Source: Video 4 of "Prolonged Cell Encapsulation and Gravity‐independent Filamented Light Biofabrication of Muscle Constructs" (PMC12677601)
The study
The authors print aligned, microfilamented gelatin methacrylate hydrogels containing Pax7-nGFP primary mouse myoblasts, using a speckled 405 nm laser during parabolic flight (microgravity). They test resins made for storing cells at 4 °C (CoolResin) or -80 °C (CryoResin).

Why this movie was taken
It belongs to the functional test of microgravity-printed constructs after 7 days of expansion and a differentiation period (10 days in the general protocol). Constructs sat in medium between platinum electrodes, with the field parallel to the myotubes. Pulses were 4 ms at 1 V/mm; the text assigns 1 Hz to this video and 5 Hz to the next. Pulses may not start at the beginning of a recording. Transmitted light (brightfield), no fluorescent marker shown; recorded at 60 fps by an external camera. First and last frames show different fields with different fibre orientation, possibly the CoolResin and CryoResin constructs in turn, but these frames carry no label saying so. Scale bar 150 µm; no clock.

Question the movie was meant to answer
Do the myotubes in the constructs move, and how does any movement relate in time to the electrical pulses?

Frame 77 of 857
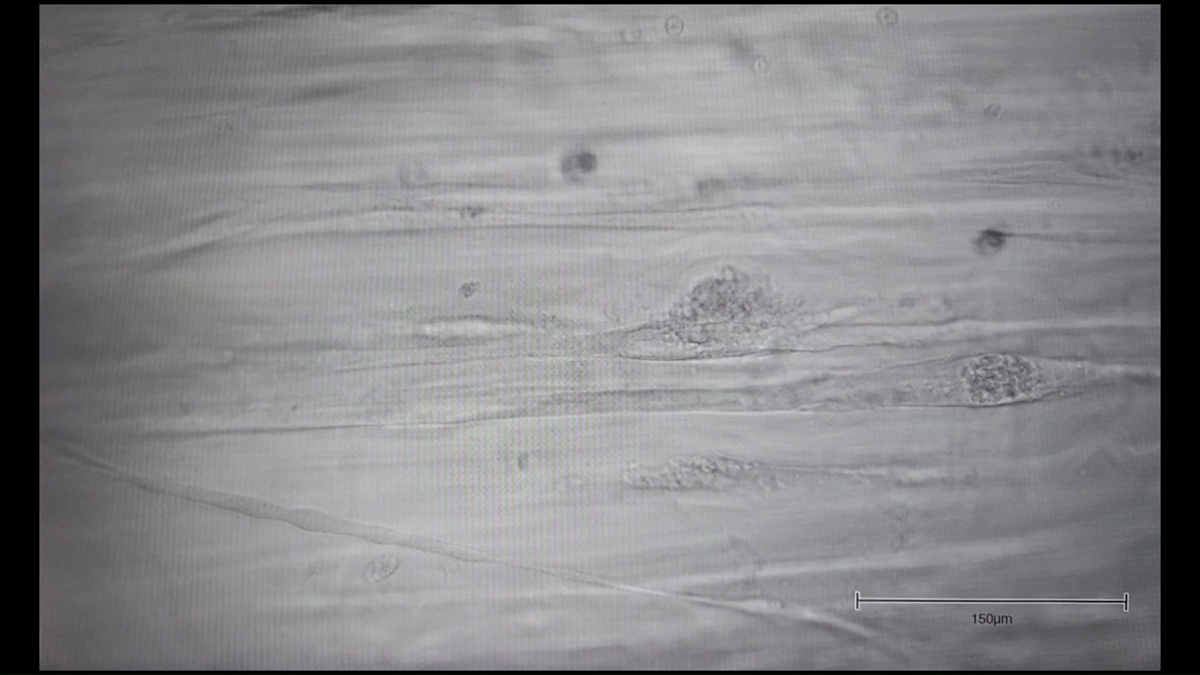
The construct is young skeletal muscle grown in CoolResin, the formulation meant for storing cells at 4 °C, as the opening title card states. Its Pax7-nGFP myoblasts, printed within a gelatin hydrogel of parallel microfilaments, should by now have expanded, left the cell cycle and fused into multinucleated myotubes. The gel filaments probably steered that fusion, since most elongated cells here lie along one shared axis. One thin process, roughly 10 µm wide and over 400 µm long, crosses that axis obliquely, so guidance is not absolute. Without a marker, some faint parallel lines may be gel filaments rather than cells.

Granular masses sit on or within spindle-shaped cells, one in a swelling about 40 µm across that tapers at both ends. They could be clustered nuclei and organelles in a thickened myotube, or degenerating, retracted cells; brightfield cannot decide. Small round bodies nearby are probably unfused or dead cells.

In mature muscle, a field pulse depolarises the membrane, voltage sensors open ryanodine receptors, and released calcium lets myosin pull on actin, giving a twitch within tens of milliseconds. Pulses at 1 Hz leave time to relax between twitches, so the test is whether shortening follows each pulse or arises spontaneously. This single view gives the layout only: it shows neither contraction nor whether pulsing has begun, and no cross-striations are resolved.

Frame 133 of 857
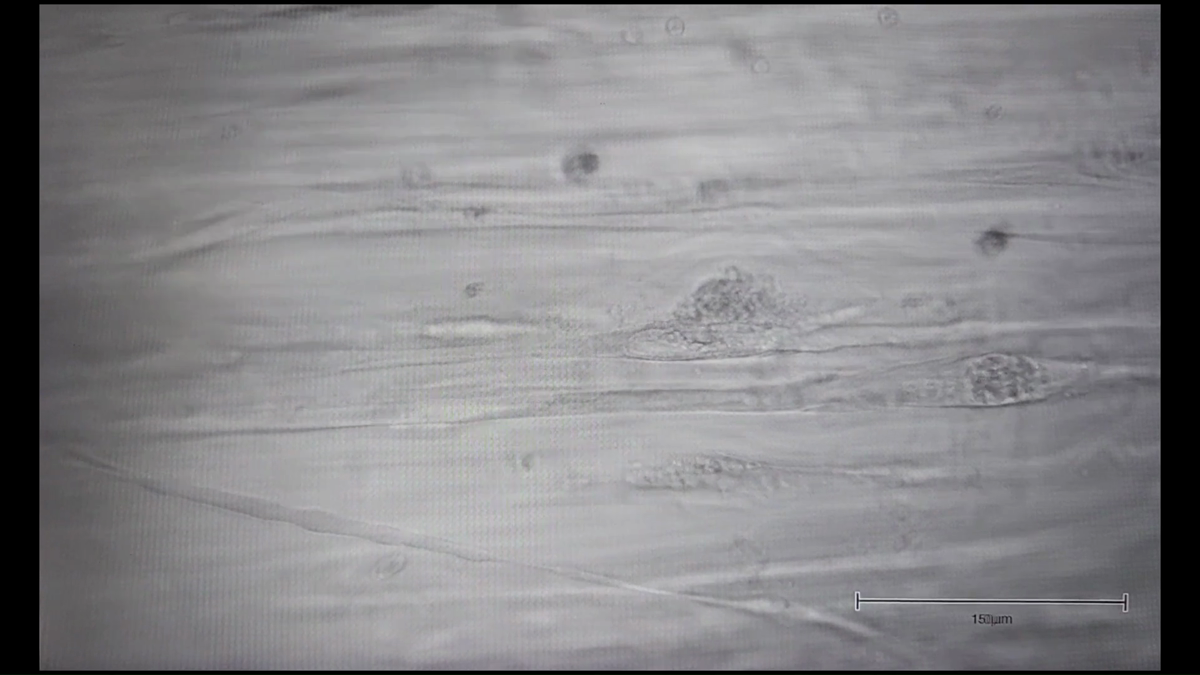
The construct twitches for the first time, and by the current frame the twitch is already reversing. The tissue rests for about 1.7 s, taking 30 frames per second, the rate implied by the companion recording labelled 5 Hz, whose twitches recur every 6 frames. It then moves along the fibre axis, away from the oblique process's thick end, and peaks in about 0.1 s. From rest, the granular cells move about 4 µm, a small body near them 5 µm, the round body beside the process 7 µm and the bodies at the upper edge only about 2 µm. Roughly half of this is undone in the current frame. The gradient points to strain in the tissue rather than a stage or camera shift.

Such a fast rise and immediate return suit calcium release engaging actomyosin and then being cleared, not crawling, growth or slow gel creep. The granular cells and round bodies travel together without clear shortening, so they are probably carried through matrix and attached neighbours by myotubes not identified here, perhaps partly outside the field.

The long quiet spell beforehand shows that the tissue was not already twitching once a second. Pulsing may just have begun, but no pulse marker shows whether this twitch was evoked or spontaneous.

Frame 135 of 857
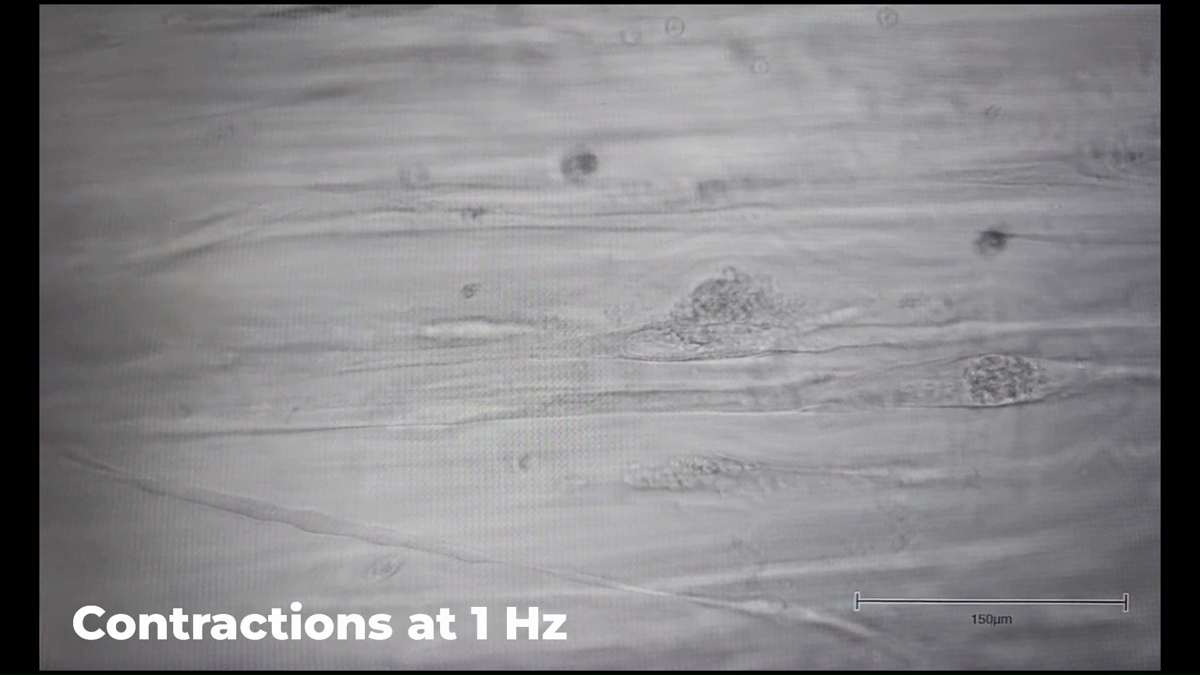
The muscle is relaxing: the tissue recoils and almost completes the return from its first twitch. Over about 0.07 s, the oblique process, the round body beside it and the small bodies near the granular cells shift roughly 2–4 µm toward the process's thicker end, opposite to the contraction, and come to within about 1 µm of where they rested before. The granular cells move back by about 1–1.5 µm, having less left to recover, and the bodies at the upper edge by about 0.3 µm.

The recoil shows the same gradient as the pull. As calcium is pumped back into the sarcoplasmic reticulum and crossbridges detach, the stretched gel and neighbouring cells probably draw the tissue back. The process slides without clearly shortening or thickening, so it may be a passive cable rather than the active myotube. Its recovery lags slightly behind the granular cells, as loosely coupled tissue might.

The authors' caption now identifies these as contractions at 1 Hz, making an evoked twitch more likely. The caption appears in the middle of a smooth fall, so it need not mark a cut. It gives the nominal rate rather than the moment of a pulse, so neither latency nor one-to-one pacing can yet be judged.

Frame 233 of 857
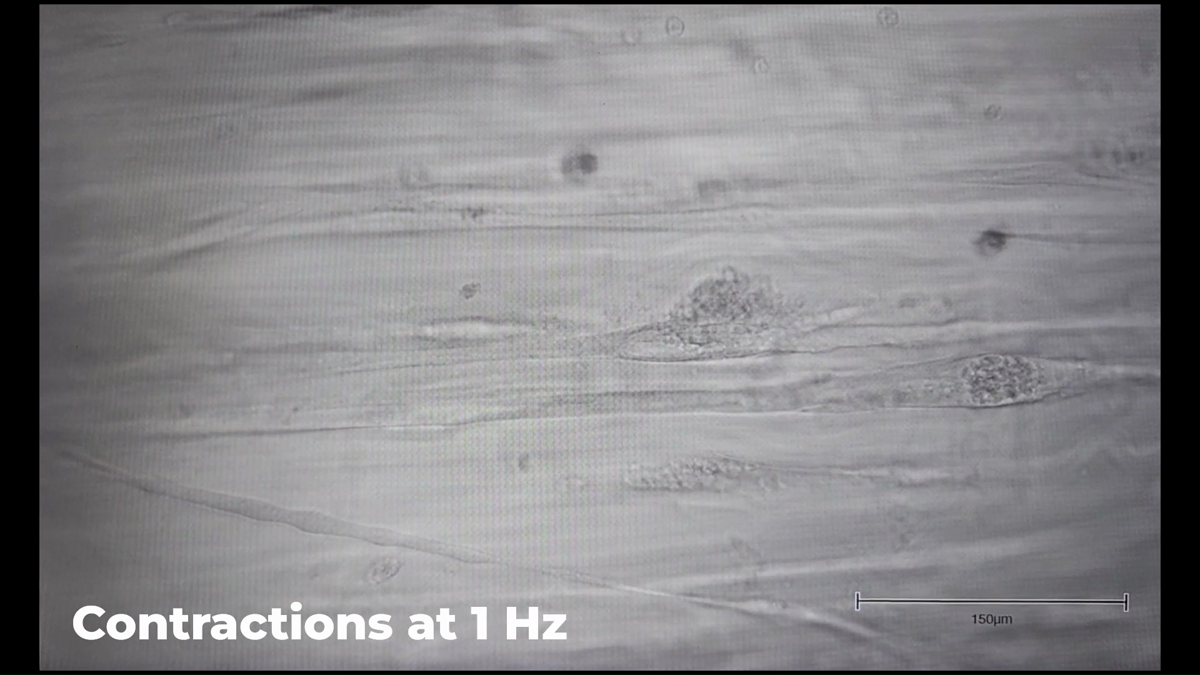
The construct now twitches rhythmically, about once a second. Three complete twitches begin about 0.8, 1.8 and 2.8 s into this interval, spaced 1.0 s apart, the first of them 1.0 s after the opening twitch. In each, the granular cells move about 3–4.5 µm along the fibre axis, away from the oblique process's thick end, the round body beside the process 6–7 µm, and the upper-edge bodies less than 2 µm. The tissue is back at rest in the current frame, nearly 0.5 s after the last onset.

Each cycle is brief, about 0.13 s wide at half height and mostly over within 0.3 s, leaving some 0.7 s of rest. That shape fits single calcium transients: release, crossbridge pull, reuptake into the sarcoplasmic reticulum, then elastic recoil. Because the tissue recovers to within about 1 µm between twitches, calcium is probably cleared before each new release, and neither tetanus nor contracture builds up.

Such even spacing matches the captioned 1 Hz and favours evoked contraction. In aligned mini-muscles printed with a related light-filament method, spontaneous contractions were irregular in frequency [PMC12510276]. A regular spontaneous rhythm remains possible in principle, because no pulse marker is shown.

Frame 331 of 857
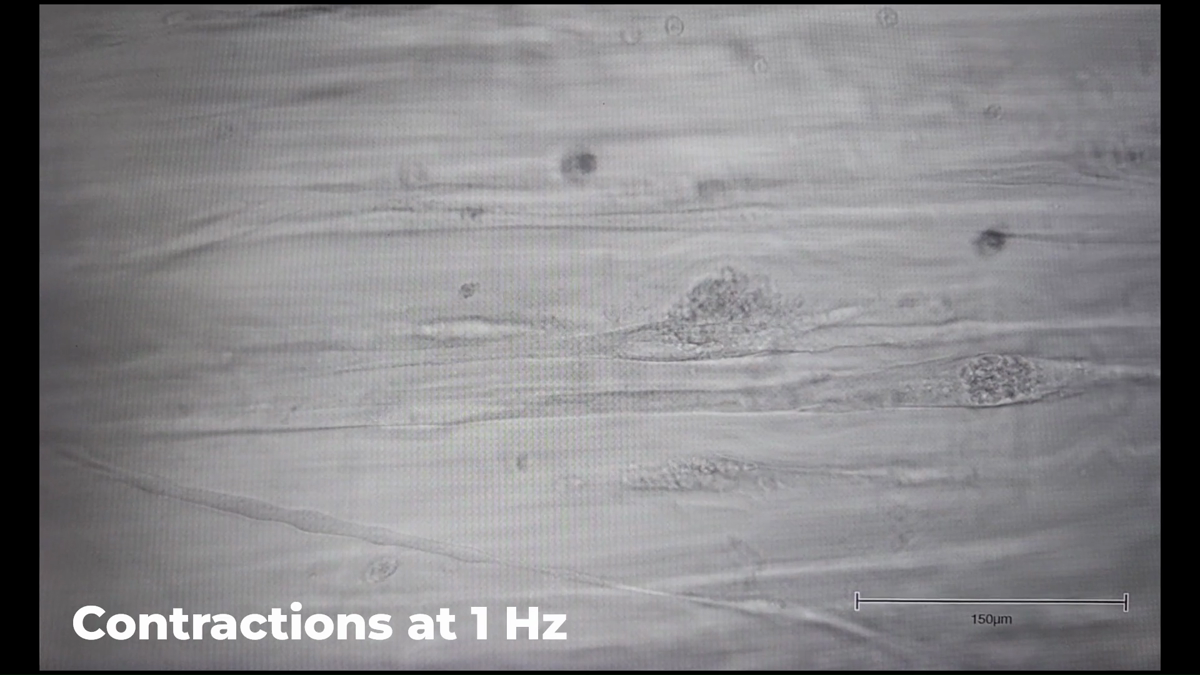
The construct keeps its rhythm through three more complete twitches. They begin about 0.55, 1.55 and 2.55 s into the interval, again 1.0 s apart, so each expected second since the first movement has brought one twitch. All travel along the fibre axis, away from the oblique process's thick end, and recoil within about 0.3 s; the current frame catches the rest about 0.7 s after the last onset.

The middle twitch is the strongest so far: the granular cells move about 5 µm against about 4 µm in its neighbours, and the process about 7.5 µm against 4.5 µm. An evoked twitch need not be identical each time. More myotubes may have fired, or more calcium may have been released, although moments sampled 0.07 s apart can also miss part of a peak. Bodies at the upper edge still move only about 2 µm, so the gradient of strain persists.

Full recovery after the larger pull shows that the gel and cell attachments recoil without slipping. The granular cells do not visibly shorten and are probably still cargo. The steady period makes pacing by the stimulator the simplest explanation, but the pulses themselves are not recorded, so their delay to each twitch cannot be measured.

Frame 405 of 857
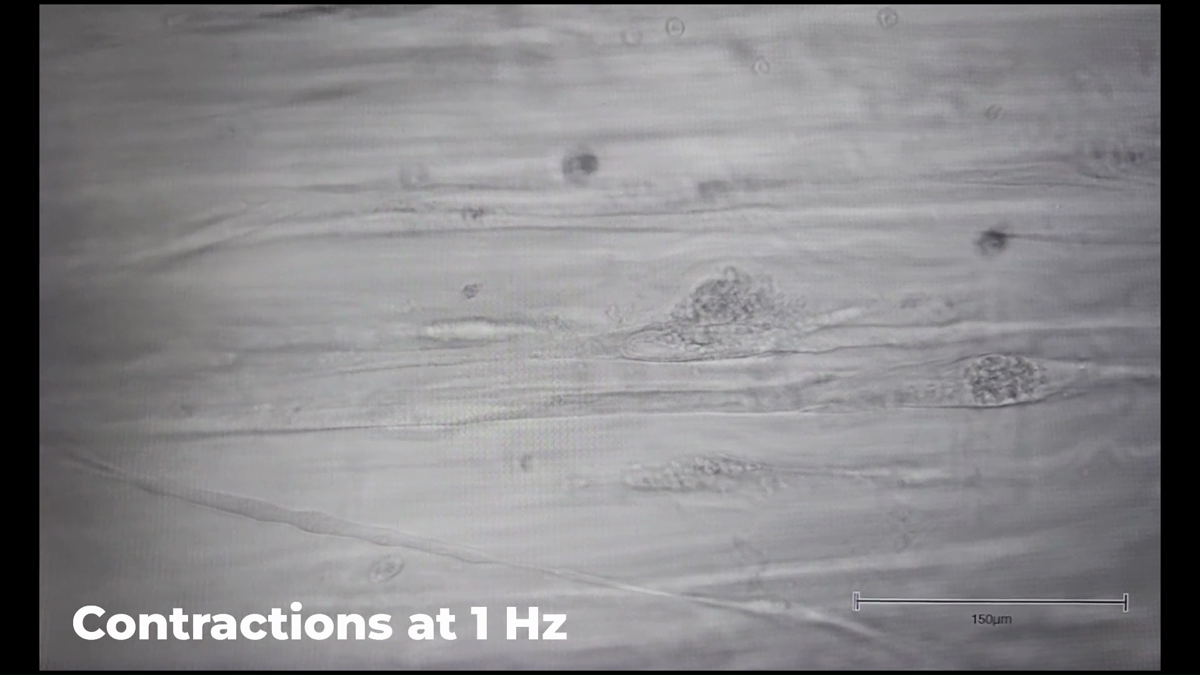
The construct twitches three more times on the same beat, and the current frame catches the last of them almost fully relaxed. Onsets fall about 0.3, 1.3 and 2.3 s into the interval, 1.0 s apart. In each, the granular cells and small bodies shift about 3.5–5.5 µm along the fibre axis, away from the oblique process's thick end, and the round body beside the process about 7 µm. About 0.17 s after the latest onset, only some 1–2.5 µm of that remains.

Bodies at the upper edge move 1–2 µm each time. Tissue near the process's thick end also moves a little further than tissue at the far end of the same fibres, so the muscle between them shortens slightly while much of the pull probably comes from beyond the field.

Ten twitches have now followed one another at nearly constant spacing, with rest between. Excitation, calcium release and reuptake therefore repeat without visible fatigue or fusion of twitches. In cultured C2C12 myotubes paced at 1 Hz, contractions likewise kept step with the pulses [PMC3534077]. Evoked contraction is the likeliest reading here, although no pulse marker is shown and the force-generating myotube is still unidentified.

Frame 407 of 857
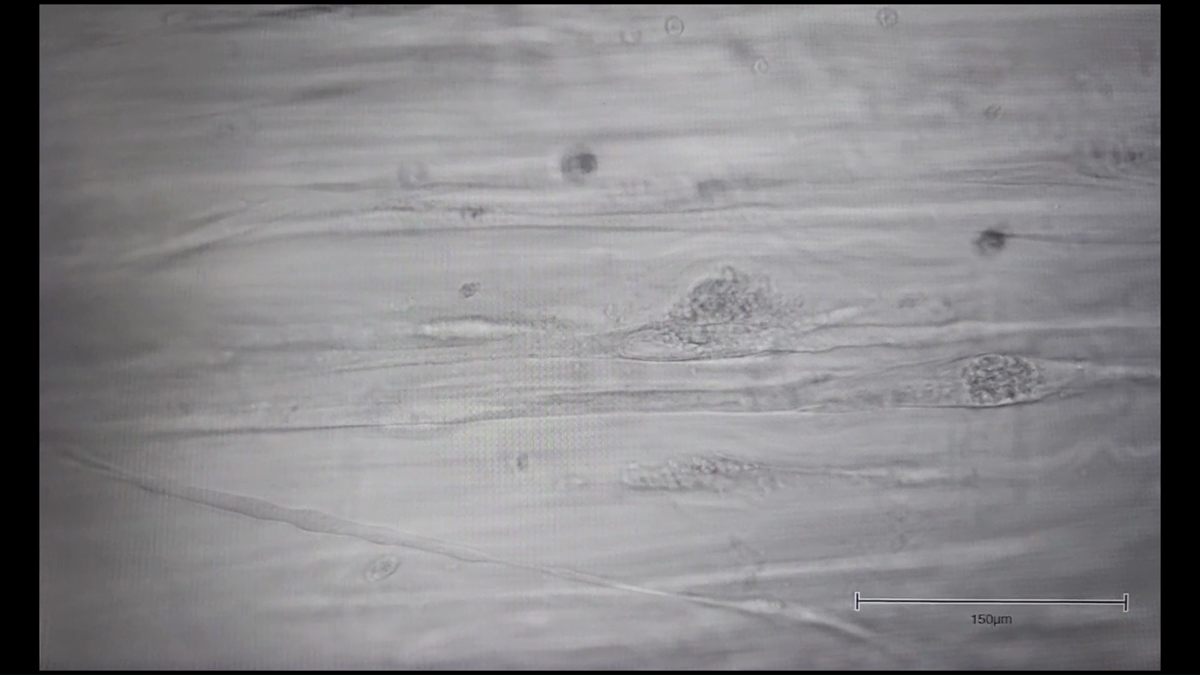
The muscle finishes relaxing from the latest twitch. Over about 0.07 s, the round body beside the oblique process and the small body near the lower granular cell move about 2 µm back toward the process's thicker end, the process and granular cells about 1–1.5 µm, and the upper bodies about 0.5 µm. The tissue is then at its resting position, roughly 0.25 s after the twitch began. Neither the process nor the granular cells visibly change shape, which still fits passive carriage as crossbridges detach and stretched gel recoils.

This is the slower tail of the return: most of the recoil came just before, in the 0.13 s after the peak. A fast fall followed by a slower tail is what calcium clearance and a viscoelastic gel would produce together.

The caption vanishes here, but the tissue position runs smoothly through the change, so no cut is needed to explain the movement. Its disappearance suggests that the authors place the end of the 1 Hz episode near this point. It does not show the last pulse, so whether the tissue is still being driven has to be judged from what it does next.

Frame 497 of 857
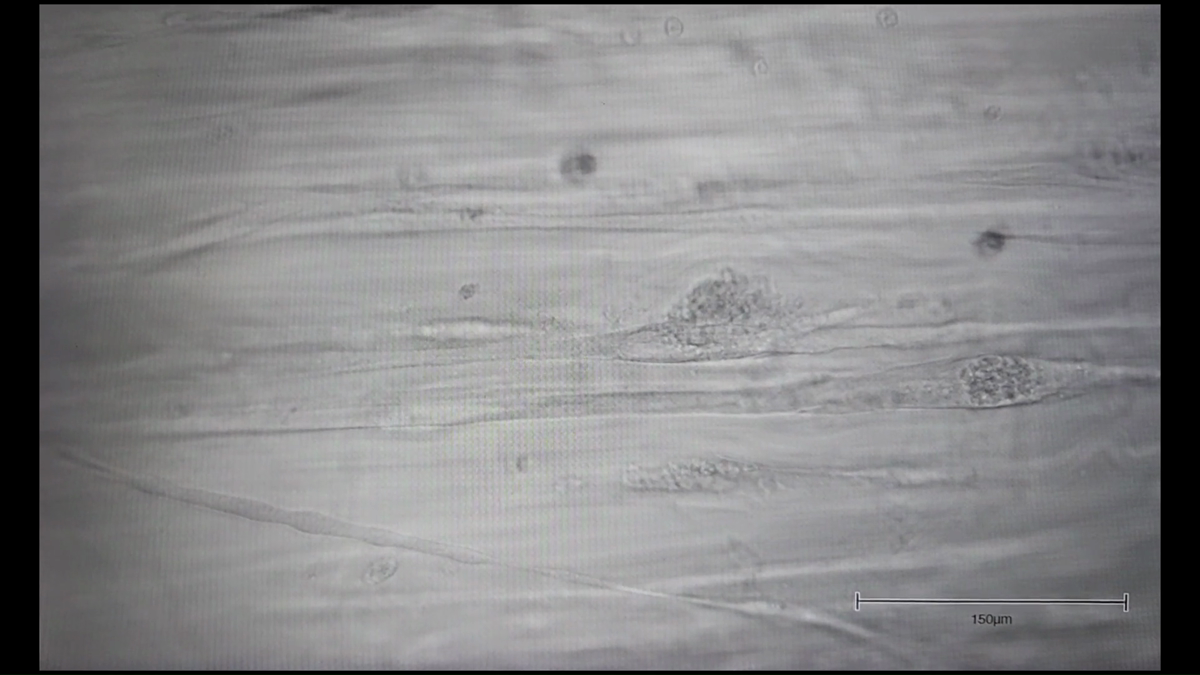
The construct twitches once more, then falls silent. The last twitch begins 1.0 s after the one before and is of usual size: the granular cells move about 4 µm and the round body beside the oblique process about 7.5 µm, and both recover within about 0.3 s. The tissue then stays within about 1 µm of rest for nearly 2 s, to the current frame. Twitches due about 1.8 and 2.8 s into the interval do not come.

The beat therefore stops abruptly, without weakening or slowing first. Fatigue or failing calcium release would more likely shrink the twitches gradually, whereas switching off the stimulator would end them like this. In cultured C2C12 myotubes, contraction also started and stopped with the pulse generator [PMC3534077]. Since the caption was already gone when this last twitch came, the caption marks the paced episode only roughly.

Together with the 1.7 s of quiet before the first twitch, the silence serves as an internal unstimulated comparison. In these short windows the muscle in this field does not contract on its own, which strengthens the case that the eleven twitches were evoked. The cells end at a stable resting length, without contracture or detachment.

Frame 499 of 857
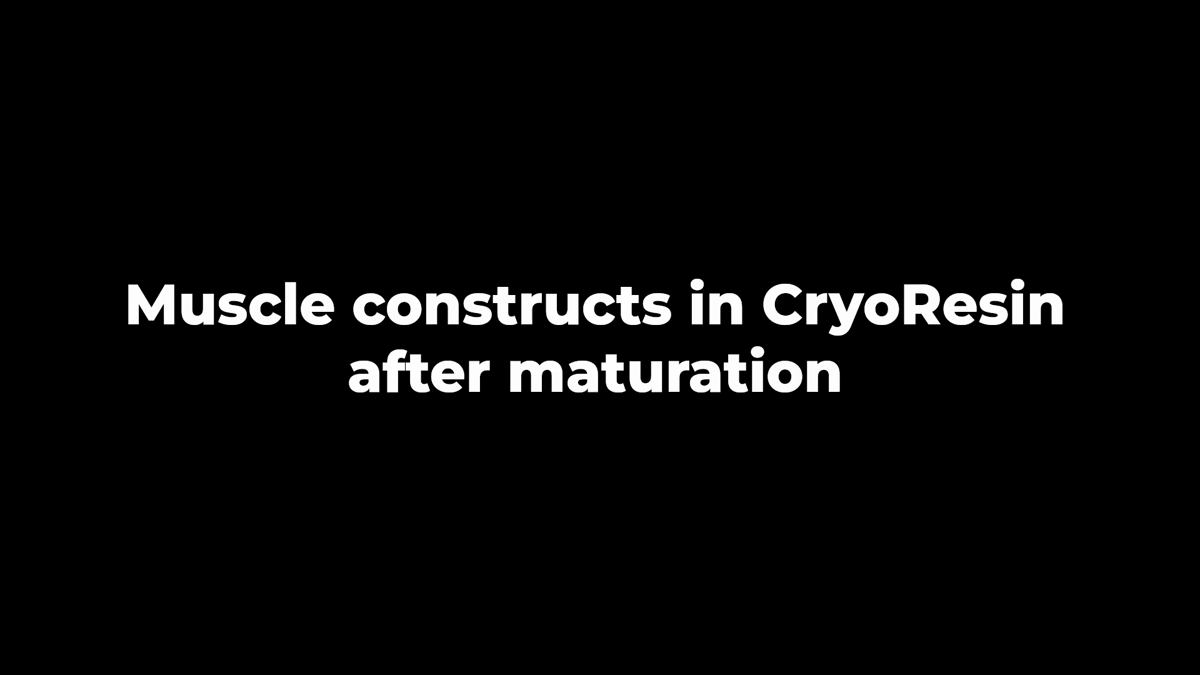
No muscle is visible now: a title card ends the CoolResin recording and introduces constructs in CryoResin after maturation. The CoolResin tissue was last seen relaxed, about 2.2 s after its final twitch began, with its granular cells and oblique process at their resting positions. Its rhythm had therefore already stopped before the cut, and its timing cannot be carried into the next recording.

The card changes the biological question. CryoResin is meant for storage at -80 °C, where ice crystals, solute concentration and osmotic stress typically damage membranes. If these myoblasts were frozen, enough had to survive to divide, fuse and build the machinery linking depolarisation to calcium release and shortening. Twitching would show that this machinery works in at least some cells, but not how many survived. The card does not state whether this construct was frozen, and different fields would not allow contraction strength to be compared fairly between resins.

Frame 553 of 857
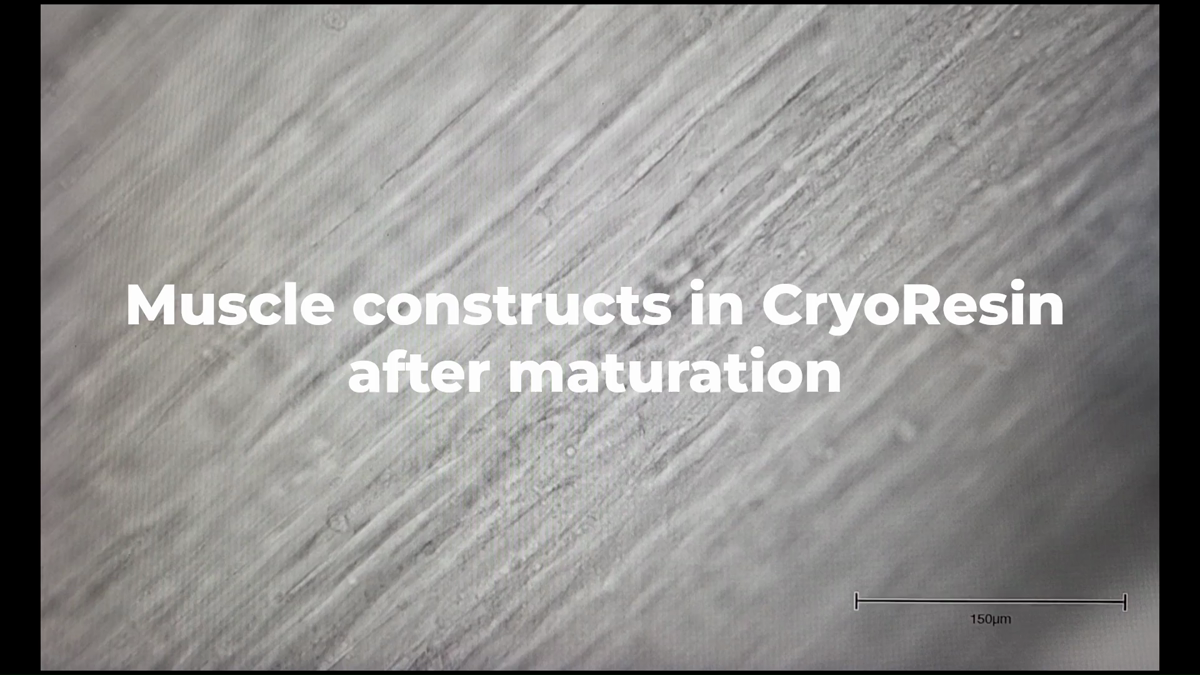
The CryoResin construct appears as a dense sheet of elongated, nearly parallel tissue, consistent with myoblasts that lined up along the gel microfilaments and probably fused into myotubes. Individual lines can be followed for roughly 100 µm or more, and a finely granular texture between them suggests cells rather than bare gel. Without nuclei or cross-striations, though, filaments and myotubes cannot be fully separated. The bundle blurs on both flanks, so the tissue lies at several depths. The few rounded bodies, about 10 µm across, may be unfused or dying cells; they say little about overall survival.

This shared axis should matter for stimulation. By a simple estimate, 1 V/mm along a 200 µm myotube could shift its end membranes by up to about 100 mV, but a 10 µm round cell by under 10 mV, so long fused cells should be excited first.

This first view gives the layout only; contraction and pacing here remain untested.

